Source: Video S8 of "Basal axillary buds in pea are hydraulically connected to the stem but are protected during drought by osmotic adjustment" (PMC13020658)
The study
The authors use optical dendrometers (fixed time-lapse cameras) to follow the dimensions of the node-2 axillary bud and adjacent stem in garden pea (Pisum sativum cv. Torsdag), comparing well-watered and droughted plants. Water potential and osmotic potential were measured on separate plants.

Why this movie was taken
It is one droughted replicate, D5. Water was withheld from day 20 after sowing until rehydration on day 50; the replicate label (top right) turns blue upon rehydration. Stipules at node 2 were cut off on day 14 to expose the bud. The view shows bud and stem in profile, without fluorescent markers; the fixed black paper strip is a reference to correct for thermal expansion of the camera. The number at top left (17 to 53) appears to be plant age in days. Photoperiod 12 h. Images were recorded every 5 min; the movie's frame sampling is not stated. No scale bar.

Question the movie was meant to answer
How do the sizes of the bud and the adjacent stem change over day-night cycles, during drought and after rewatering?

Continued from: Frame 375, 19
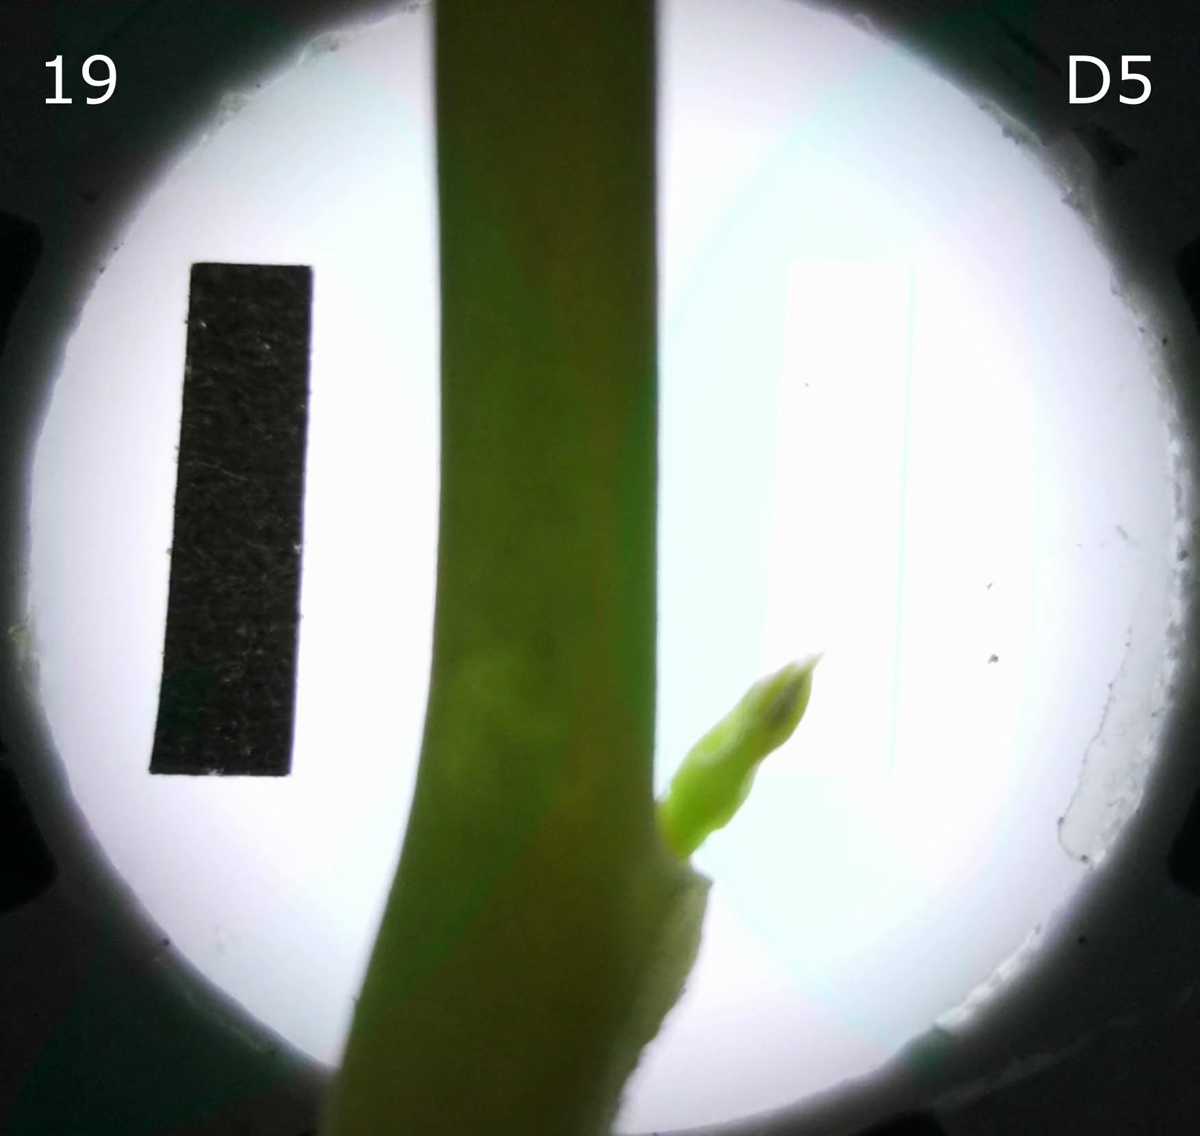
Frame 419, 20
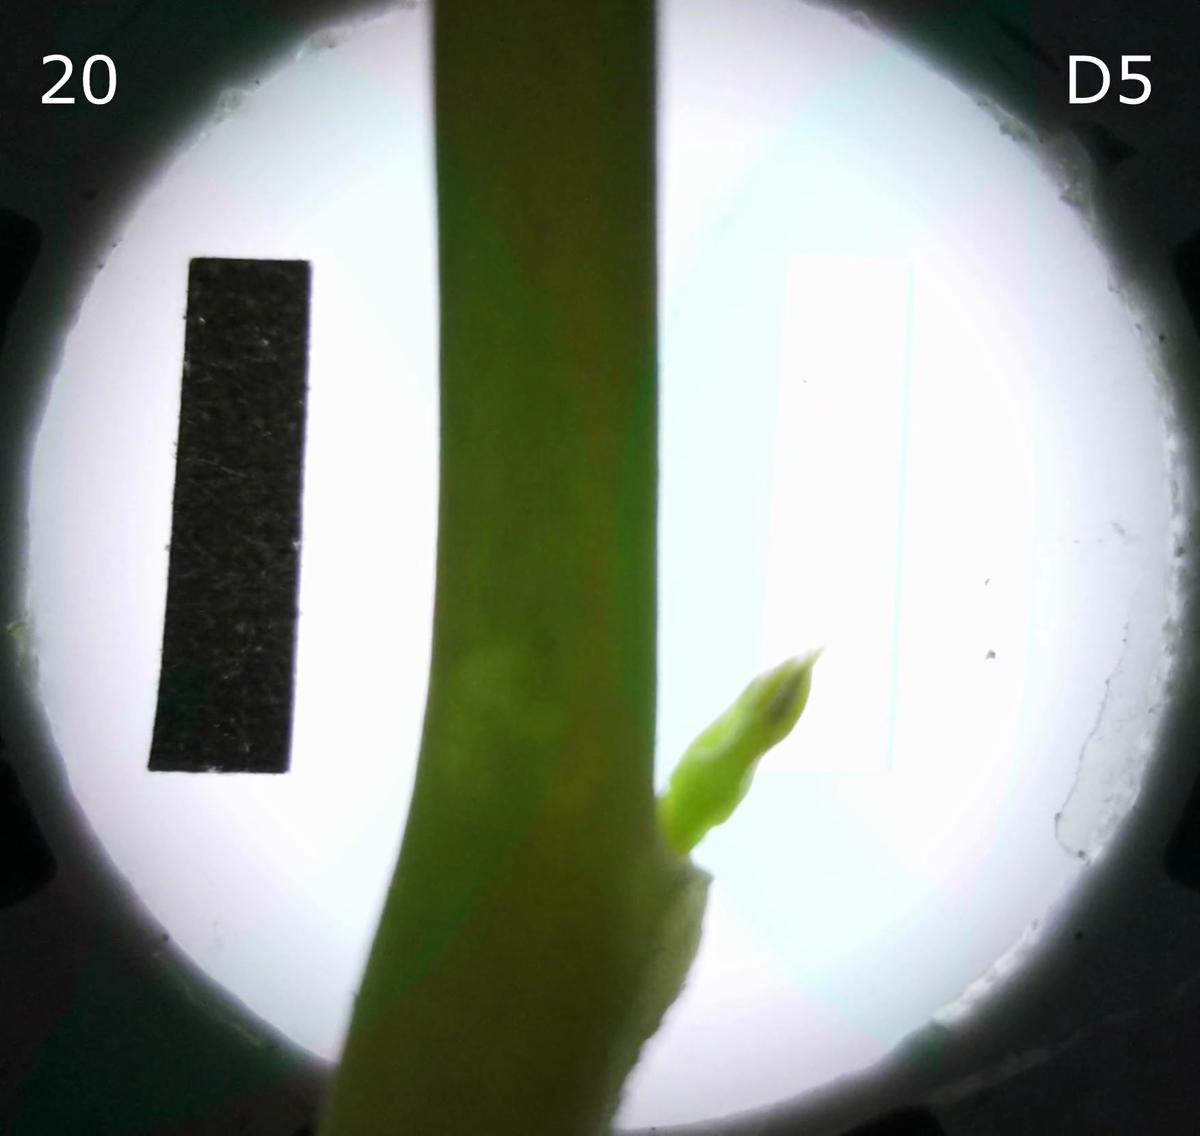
The node crosses into day 20, when water is to be withheld, with its water status visibly unaltered. The stem's flanks keep their spacing and the bud keeps its length, girth, angle and closed tip. The bud's tiny rise is shared by the fixed strip, so it is neither elongation nor lifting of the bud.

This steadiness does not show that stem or bud resists drought, because the soil has had little or no time to dry. The roots probably still draw on nearly full soil reserves, keeping xylem water potential high enough for the living stem cells to hold their turgor. The bud enters the treatment as compact as it was on day 17, so its lack of visible growth predates any shortage. If it stays small later, drought alone could not be taken as the reason; a change in its girth or length would be the more informative sign.

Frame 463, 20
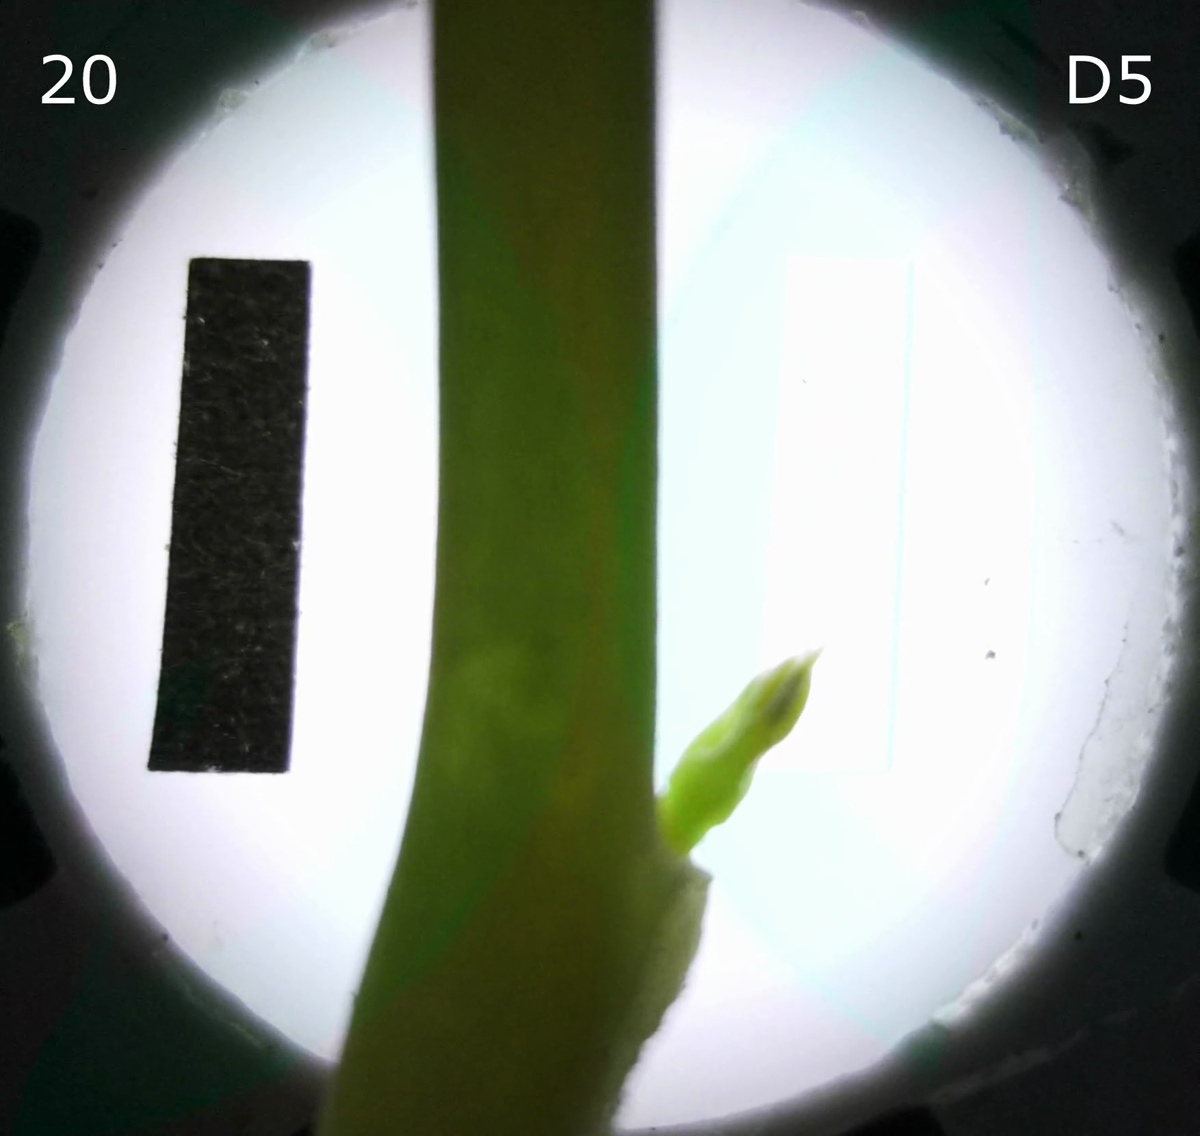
The node shows no readable change over this part of day 20, the day water is withheld. The stem's flanks keep their spacing and their distance from the fixed strip throughout, and the bud keeps its length, girth, angle and closed tip, so neither tissue has lost or gained enough water to see by eye.

The plant is probably still living on water stored in the soil. As long as the roots can reach it, xylem water potential should stay high enough for the stem's living cells to keep their turgor, so the lack of shrinkage says little yet about drought tolerance. In drying plants generally, stomatal closure can further delay the fall by slowing transpiration, but probably nothing calls for that this early. The first sign of shortage would more likely be daytime stem narrowing that is not fully recovered overnight.

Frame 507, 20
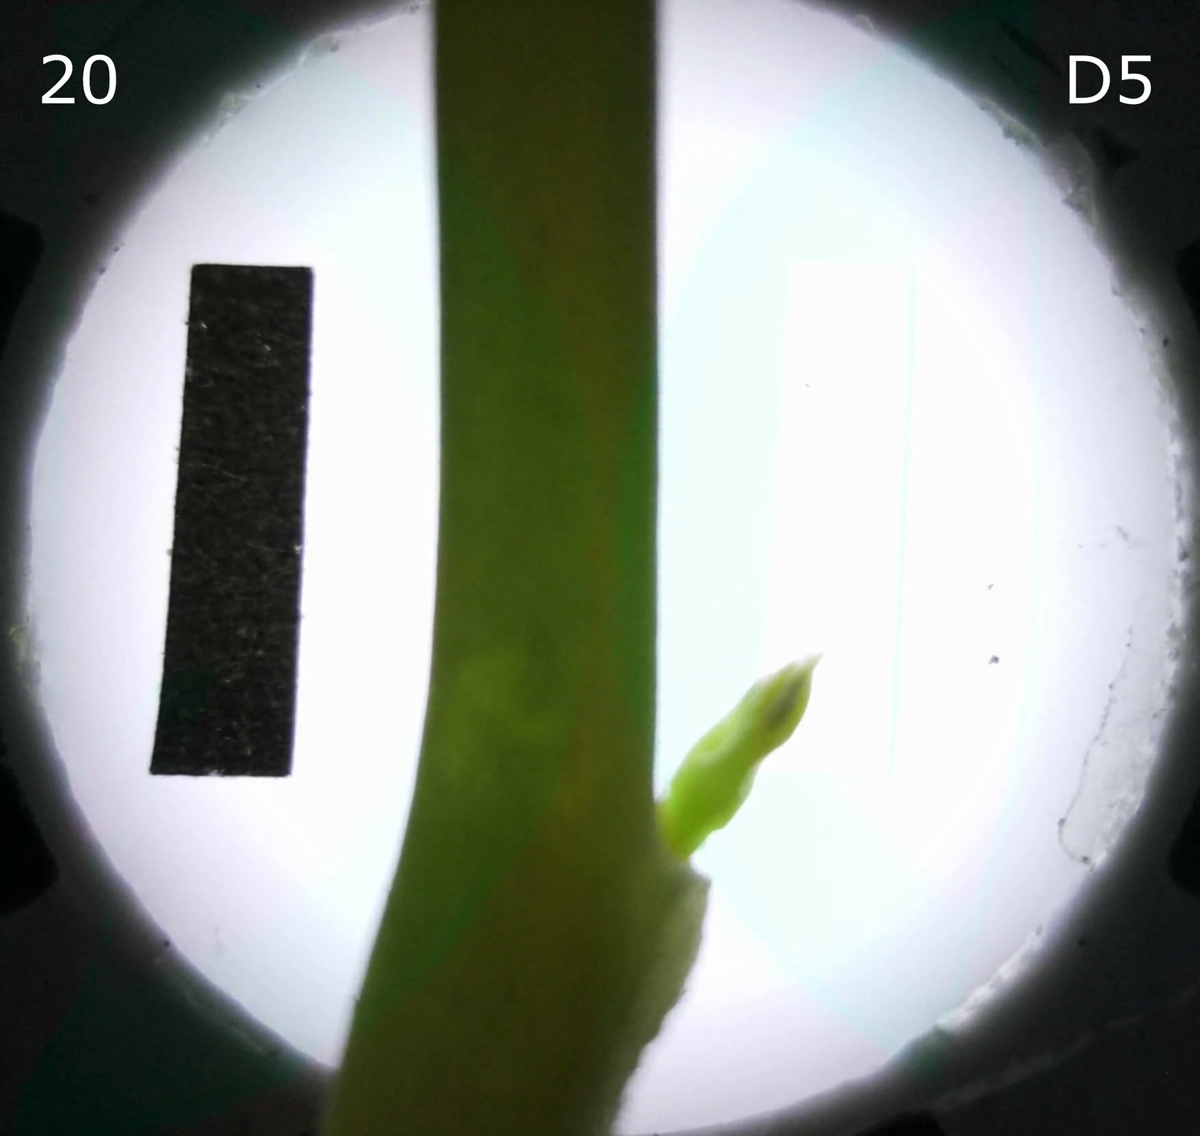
The node keeps its water balance through the rest of this stretch of day 20, with no shrinkage of stem or bud that can be read by eye. The stem's flanks keep almost the same spacing, and any hint of narrowing is no larger than the camera shift shown by the fixed strip. The bud moves slightly downward with the strip and keeps its length, girth and closed tip, so it is neither drooping nor losing visible turgor.

The roots are therefore probably still meeting transpiration from water left in the soil, and xylem tension has not risen enough to draw a visible volume from the stem's living cells. A small, reversible daytime loss could still be hidden at this scale. The bud's unchanged girth cannot yet show whether it is buffered from the stem, because the stem itself has not clearly been stressed.

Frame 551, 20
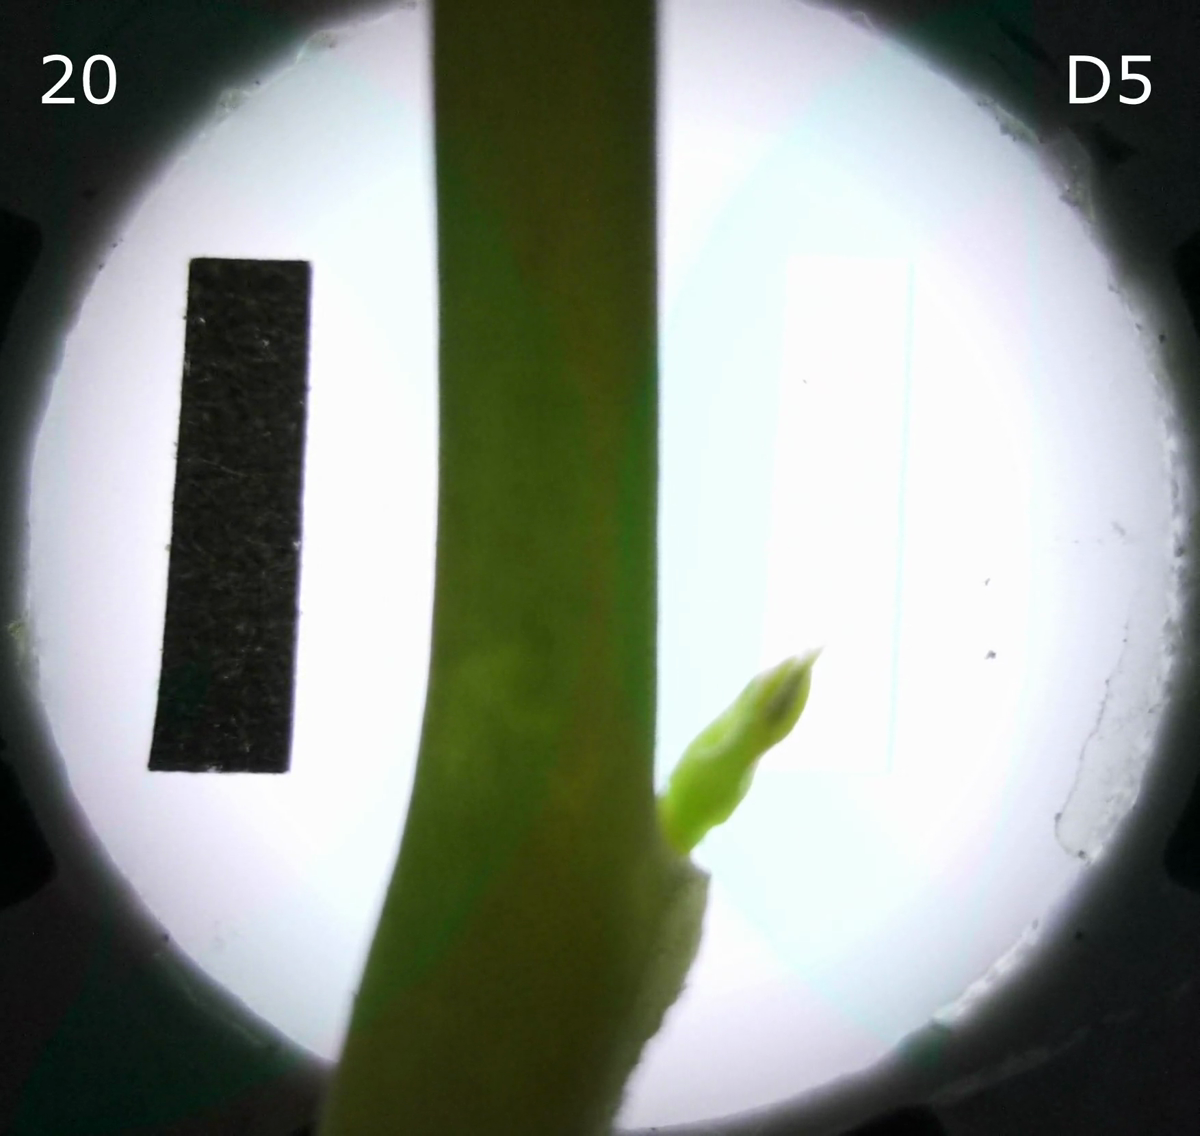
The node still shows no sign of water shortage late on day 20: the bud keeps its length, girth and closed tip, and its slight rise is shared by the fixed strip, so it is neither elongating nor lifting. The stem has certainly not narrowed. It is wider by a little under 1%, which is small but several times the change in the strip's own width.

The gain comes as the node passes from the warm, probably lit, half of the daily cycle into the cool, probably dark, half. Days 17 to 19 show the same order, with the stem narrowest in the warm half and widest near the end of the day. This fits living stem cells regaining water lost by day as transpiration falls and the roots catch up, so a faint daily exchange with the xylem probably exists even in wet soil. Recovery this complete suggests that the soil can still supply it. The bud shows no matching change in girth, although a proportionally similar swing in so slender an organ would be too small to see.

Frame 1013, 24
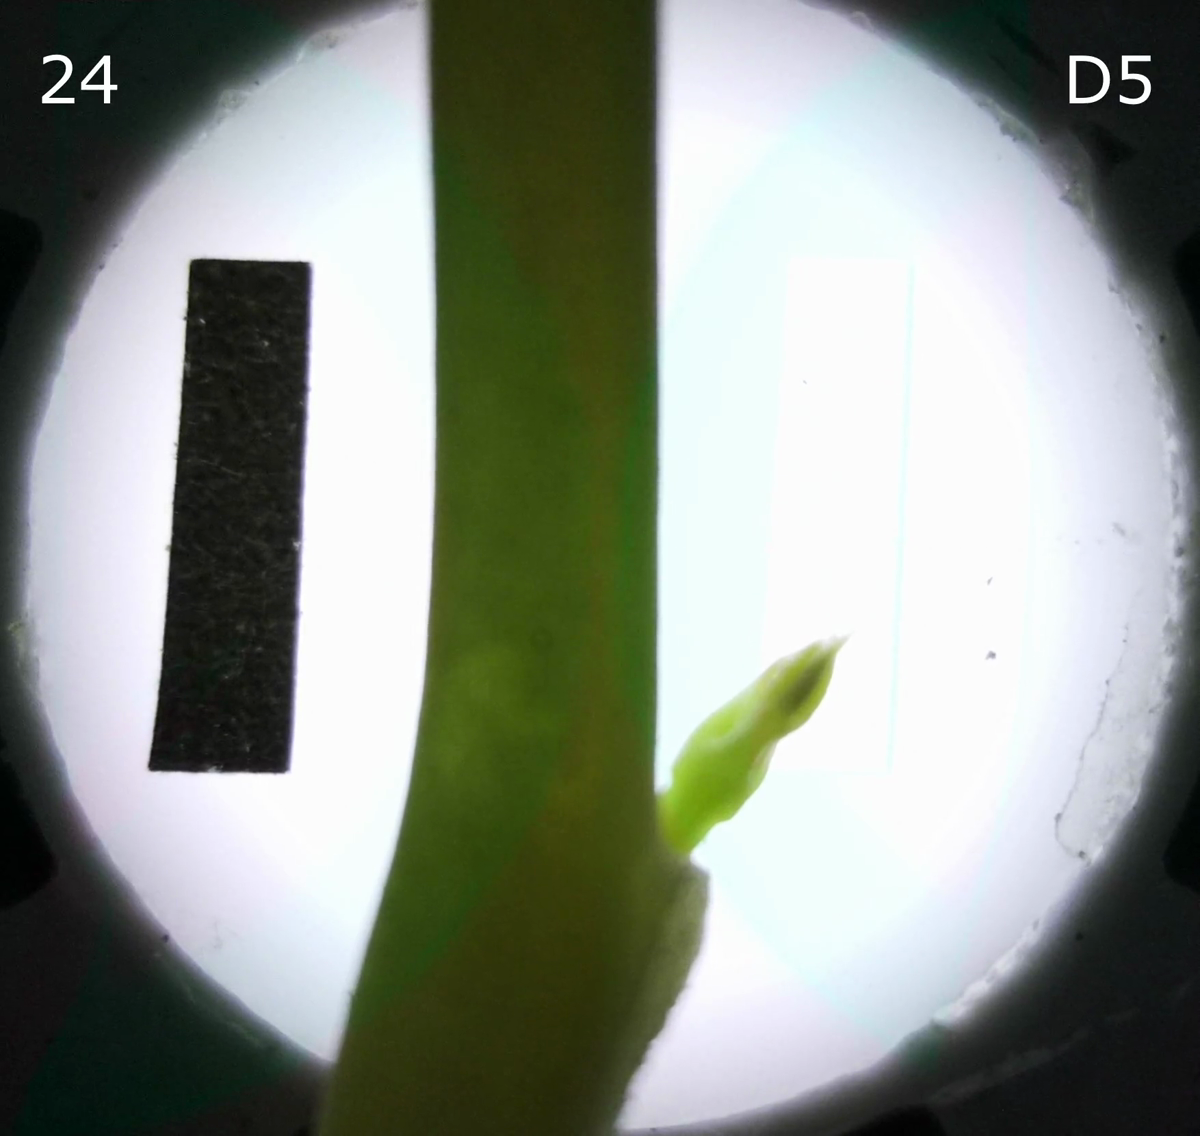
The bud leaves its arrest and starts to grow while the stem keeps its water, so four days without watering have not produced visible dehydration at this node. Bud length and girth stay flat until late day 22. Over about a day the bud then lengthens by roughly an eighth, its leafy middle gains almost a fifth in girth and its stalk-like base thickens by about a quarter, while it leans slightly farther out with the tip still closed. Most of this comes during day 23, chiefly in its warm, probably lit, half, and enlargement then stops into day 24. The fixed strip hardly moves. The stem is about 2% wider, mostly at the flank opposite the bud.

Bud cells therefore probably have turgor above the threshold for wall yielding, with solutes drawing in water as their walls extend. Refilling is unlikely, because the bud had not shrunk beforehand. A well-watered replicate's bud also enlarges over these days, so the start need not be a drought response; a change in apical restraint or sugar supply could have released it. The stem's gain may be slow radial growth or fuller hydration. Outgrowth into a branch has not begun.

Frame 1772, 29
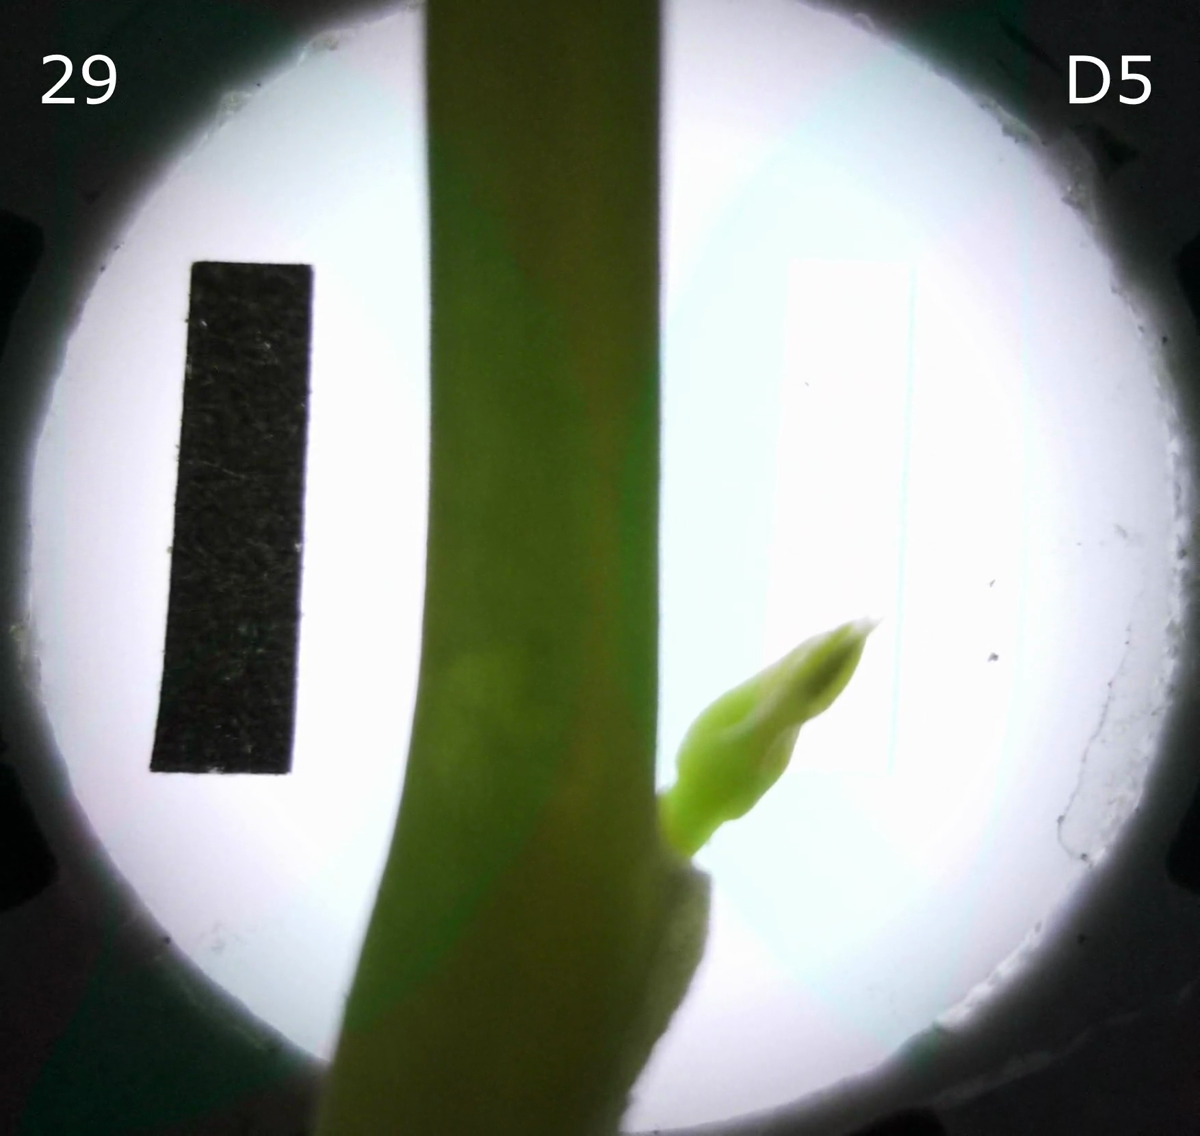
The bud gains another eighth in length by the end of day 29, nine days after watering stopped, but it grows in two bursts separated by rest. A short advance ends on day 25, and the bud then stays the same length and girth for about three and a half days. A second burst begins in the latter half of day 28 and continues more slowly through day 29. By the end the leafy middle has gained almost a fifth in girth above the narrower base, the bud leans farther out, and its leaves remain closed over the tip.

Both bursts fall mainly in the warm, probably lit, half of the cycle. Warmth or fresh photosynthate may therefore promote wall extension while soil water is still ample, though a daily rhythm in restraint from the shoot tip would look the same. The long rest cannot be put down to falling stem water, because the stem does not shrink during it.

The stem is about 3% wider, mainly at the flank opposite the bud, and its daily swing stays near 1%. Its living cells have not lost net water; slow radial growth or better hydration could explain the gain. Roots probably still find enough soil water to sustain turgor in both tissues.

